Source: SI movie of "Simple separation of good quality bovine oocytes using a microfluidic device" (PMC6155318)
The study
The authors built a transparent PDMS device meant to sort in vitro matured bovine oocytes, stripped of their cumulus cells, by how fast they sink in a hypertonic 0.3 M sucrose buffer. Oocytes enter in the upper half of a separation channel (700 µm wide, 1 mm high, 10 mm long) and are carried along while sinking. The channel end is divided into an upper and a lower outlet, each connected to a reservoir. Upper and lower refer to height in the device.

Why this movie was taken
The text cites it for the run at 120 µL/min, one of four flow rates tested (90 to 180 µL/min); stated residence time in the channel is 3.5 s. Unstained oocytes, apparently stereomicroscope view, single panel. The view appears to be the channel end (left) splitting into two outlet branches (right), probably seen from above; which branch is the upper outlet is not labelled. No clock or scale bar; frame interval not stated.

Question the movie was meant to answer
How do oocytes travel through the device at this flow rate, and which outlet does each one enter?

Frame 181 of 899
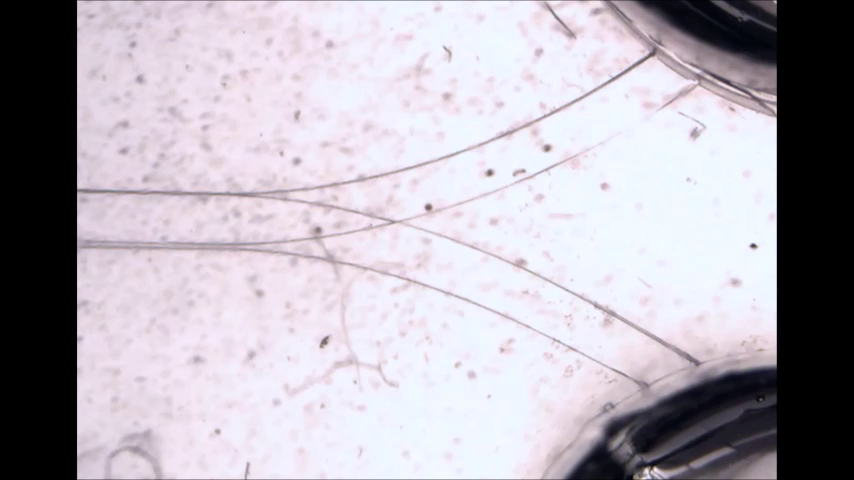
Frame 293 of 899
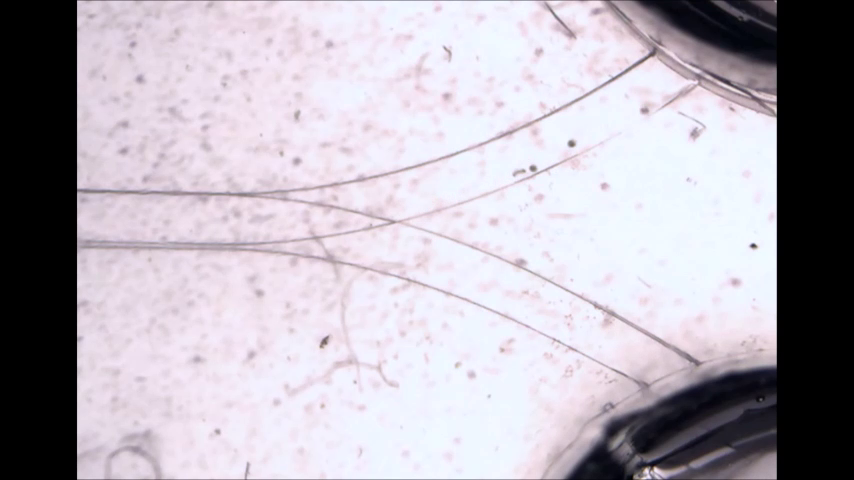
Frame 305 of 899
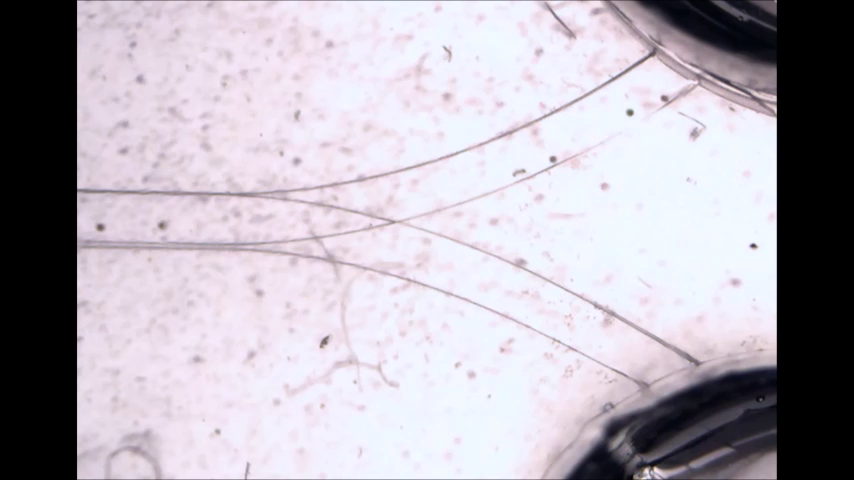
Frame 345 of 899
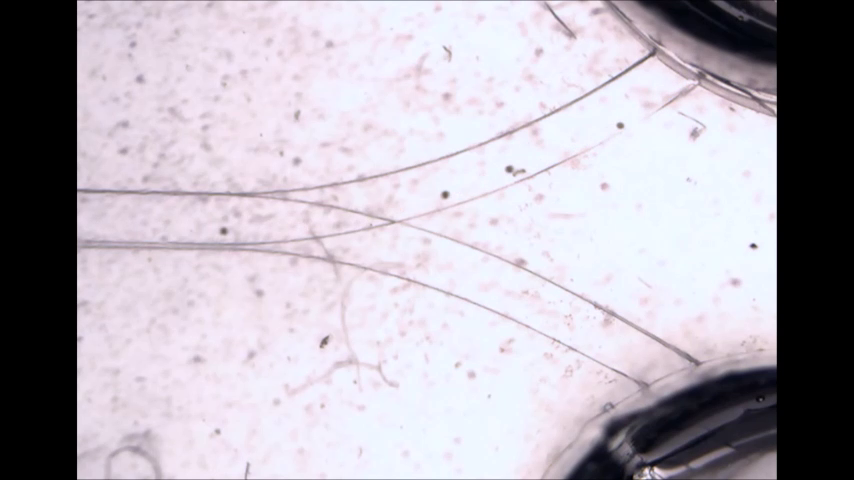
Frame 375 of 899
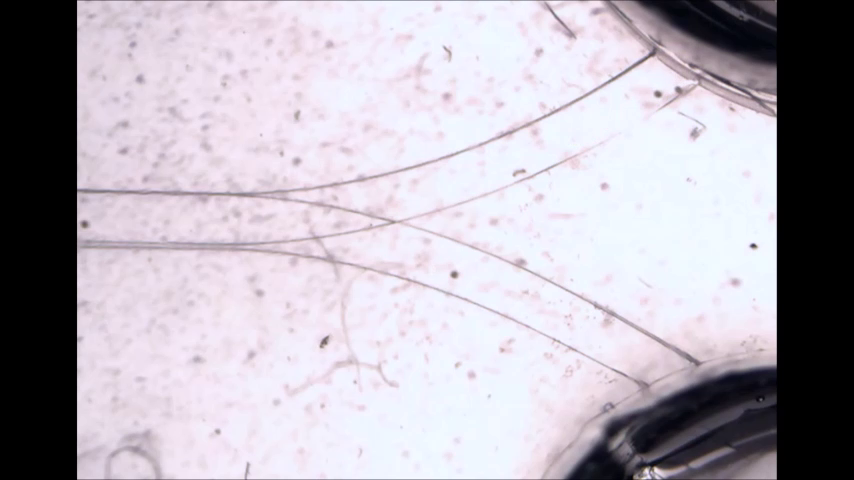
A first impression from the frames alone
In both branches the slow cells lie toward the wall on the outside of the bend, as if dragged sideways by the other layer. Seen: left-going creepers run within about 0.1-0.15 mm of the left branch's right-hand wall, while faster cells keep about 0.18-0.25 mm away. In the right branch the slow 21st ran about 0.15 mm from the left-hand wall, while the faster 20th kept about 0.35 mm clear, and the 21st first veered left before turning right. The pattern is therefore roughly mirrored: slow cells sit on the side facing the other branch. My notes treated side-wall drag as a cause of slowing. An alternative inference is that both features have one cause: a cell near the dividing height sits where the two layers turn opposite ways, is pulled briefly toward the other branch, and is slowed there. Side-wall distance would then record how close the cell came to the dividing height. The mirror rests mainly on the 21st; the slowed 14th and 25th stayed about 0.3 mm from either side wall.

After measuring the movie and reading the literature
Slow egg cells ride nearer the opposite branch
In one film of 29 cow egg cells entering two stacked outlets, the slower a cell moved in its branch the nearer it lay to the side facing the other branch, and a flow simulation explains both features by how close the cell was to the height where the two layers part.

What could not be tested comes first: no height was imaged, there is one movie, and the device drawing (Fig S1) could not be opened. The position-speed link is seen; its cause rests on simulation.

Oocytes reach the split in one narrow lane, about 6 px (0.07 mm) wide, and then fan out. I tracked 29 cells, 18 into the image-upper branch and 11 into the image-lower one.

In both branches slower cells lie nearer the wall on the outside of the bend, facing the other branch. In the image-upper branch 142 of 153 cell pairs follow this order, and the nine slowest are exactly the nine outermost. In the image-lower branch 46 of 55 pairs do. That branch leans on cells 5, 14 and 21: the other eight give only 0.57, p=0.14, and speed on a reconstructed camera clock gives no significant link there.

Side-wall drag cannot explain the lower branch, where the fastest cells are past mid-branch and nearer the opposite wall. Upstream position contributes, but the spread grows at the split and the link persists after allowing for it.

I solved slow viscous flow in the traced geometry with the two layers open to each other where they overlap. Points released at different heights fan out over nearly the observed distances, those nearest the dividing height being outermost and slowest. Closing the divider through the overlap removes the fan but keeps the slowing. So the sideways shift comes from the other layer, the slowing from ending beside the new floor or ceiling, and height links them. A literal pull toward the other branch is visible in only two of 29 cells, 5 and 21, by 1.9 and 3.2 px; the simulation also gives about 2 px there and none in the other branch. The Methods describe two bonded plates and no middle one.

Cells slow along the image-upper branch (16 of 18) and speed up along the other (11 of 11), as simulated if the first is the upper outlet, as Fig 3 draws it. The run would then be 18 upper to 11 lower, opposite to the reported 6:4, though not firmly (p=0.07).

Against the model: simulated speeds are too high, most in the lower branch; the fastest upper-branch cells lie 2-3 px beyond simulated paths; sinking speed was chosen, not measured.

The paper reports none of this. Height-dependent turning at crossing channels is known (PMC6632020). This is a new instance of ordinary laminar flow, useful as a marker of marginal sorting, with no direct bearing on oocyte biology.

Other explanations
1) Side-wall drag alone (about 5% as sole cause). For: it fits A, where wall distance and speed go together. Against: in B speed is unrelated to nearest-wall distance (rho 0.12, p=0.73); mid-branch cell 14 (22.4 px from outer wall, 28.7 px from inner) runs 5.4 px/frame while cells 10, 24 and 29, only 18-19 px from the inner wall, run 7.2-7.4. It may add to slowing of A's creepers, which nearly touch the wall.

2) Sideways order inherited from upstream (contributes; about 10% as main cause). For: upstream y correlates with outer distance, -0.84 in A and 0.64 in B; start y shifts simulated distance about 0.8 px per px. Against: spread grows 2.5- and 5.8-fold, partial correlations remain 0.94 and 0.90, and start y at fixed height leaves speed unchanged.

3) Parallax from an oblique view (under 5%). For: doubled wall lines 4 px apart could shift cells by height in the right sense in both branches, and may explain part of the upstream y order. Against: a few px cannot give 13-22 px (inference).

4) Inertia or Dean flow (under 3%): Reynolds number about 2 (my estimate); inertia-free flow already gives the pattern.

5) Timing or linking artefact (about 3% in A, 10% for the strength in B): renewal is irregular; frame-time jitter is survived but the camera-clock speed in B is not significant.

6) Cell size or density. Not tested; it may decide a cell's height, but is not needed for the link.

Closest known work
PMC6632020 (opened, passages read) is the nearest: dual-depth crossing microchannels in which a particle's height decides which stream carries it off, seen by confocal microscopy. Same: height-dependent turning where open channels cross in laminar flow. Differs: micrometre beads sorted by size in lattices. Left as new: a paired sideways-position and speed signature in both outlets of a stacked sedimentation sorter, with large cells in a plain top view.

PMC6155318 (opened, source): same device, trajectories not analysed.

Not opened, seen only as search openings: PMC10456911 (gravity separation of live and dead yeast; same aim), PMC1779266 (magnetic split-flow fractionation; two fractions set by outlet flow), PMC8392838 and PMC5727182 (grooves or ridges moving particles by secondary flow; different geometry).

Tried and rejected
First tracker broke or mixed cells (44 fragments); replaced by joint linking with variable camera steps. Automatic tracing of A's lower wall failed and was redone. First flow solver diverged, second stopped on a print error, third converged with flux 300.0 throughout. Speed on the reconstructed camera clock was set aside because some main-channel speeds came out plainly wrong, but it does go against branch B (rho 0.42). One statistics call failed on syntax, redone. Side-wall drag, upstream inheritance and a closed divider were rejected as sole causes. Averaging flow over a cell-sized sphere did not remove the speed mismatch. A first coarse set of start heights with sinking missed the outermost A paths (10.4 px at best); finer heights reach 6.4 px.

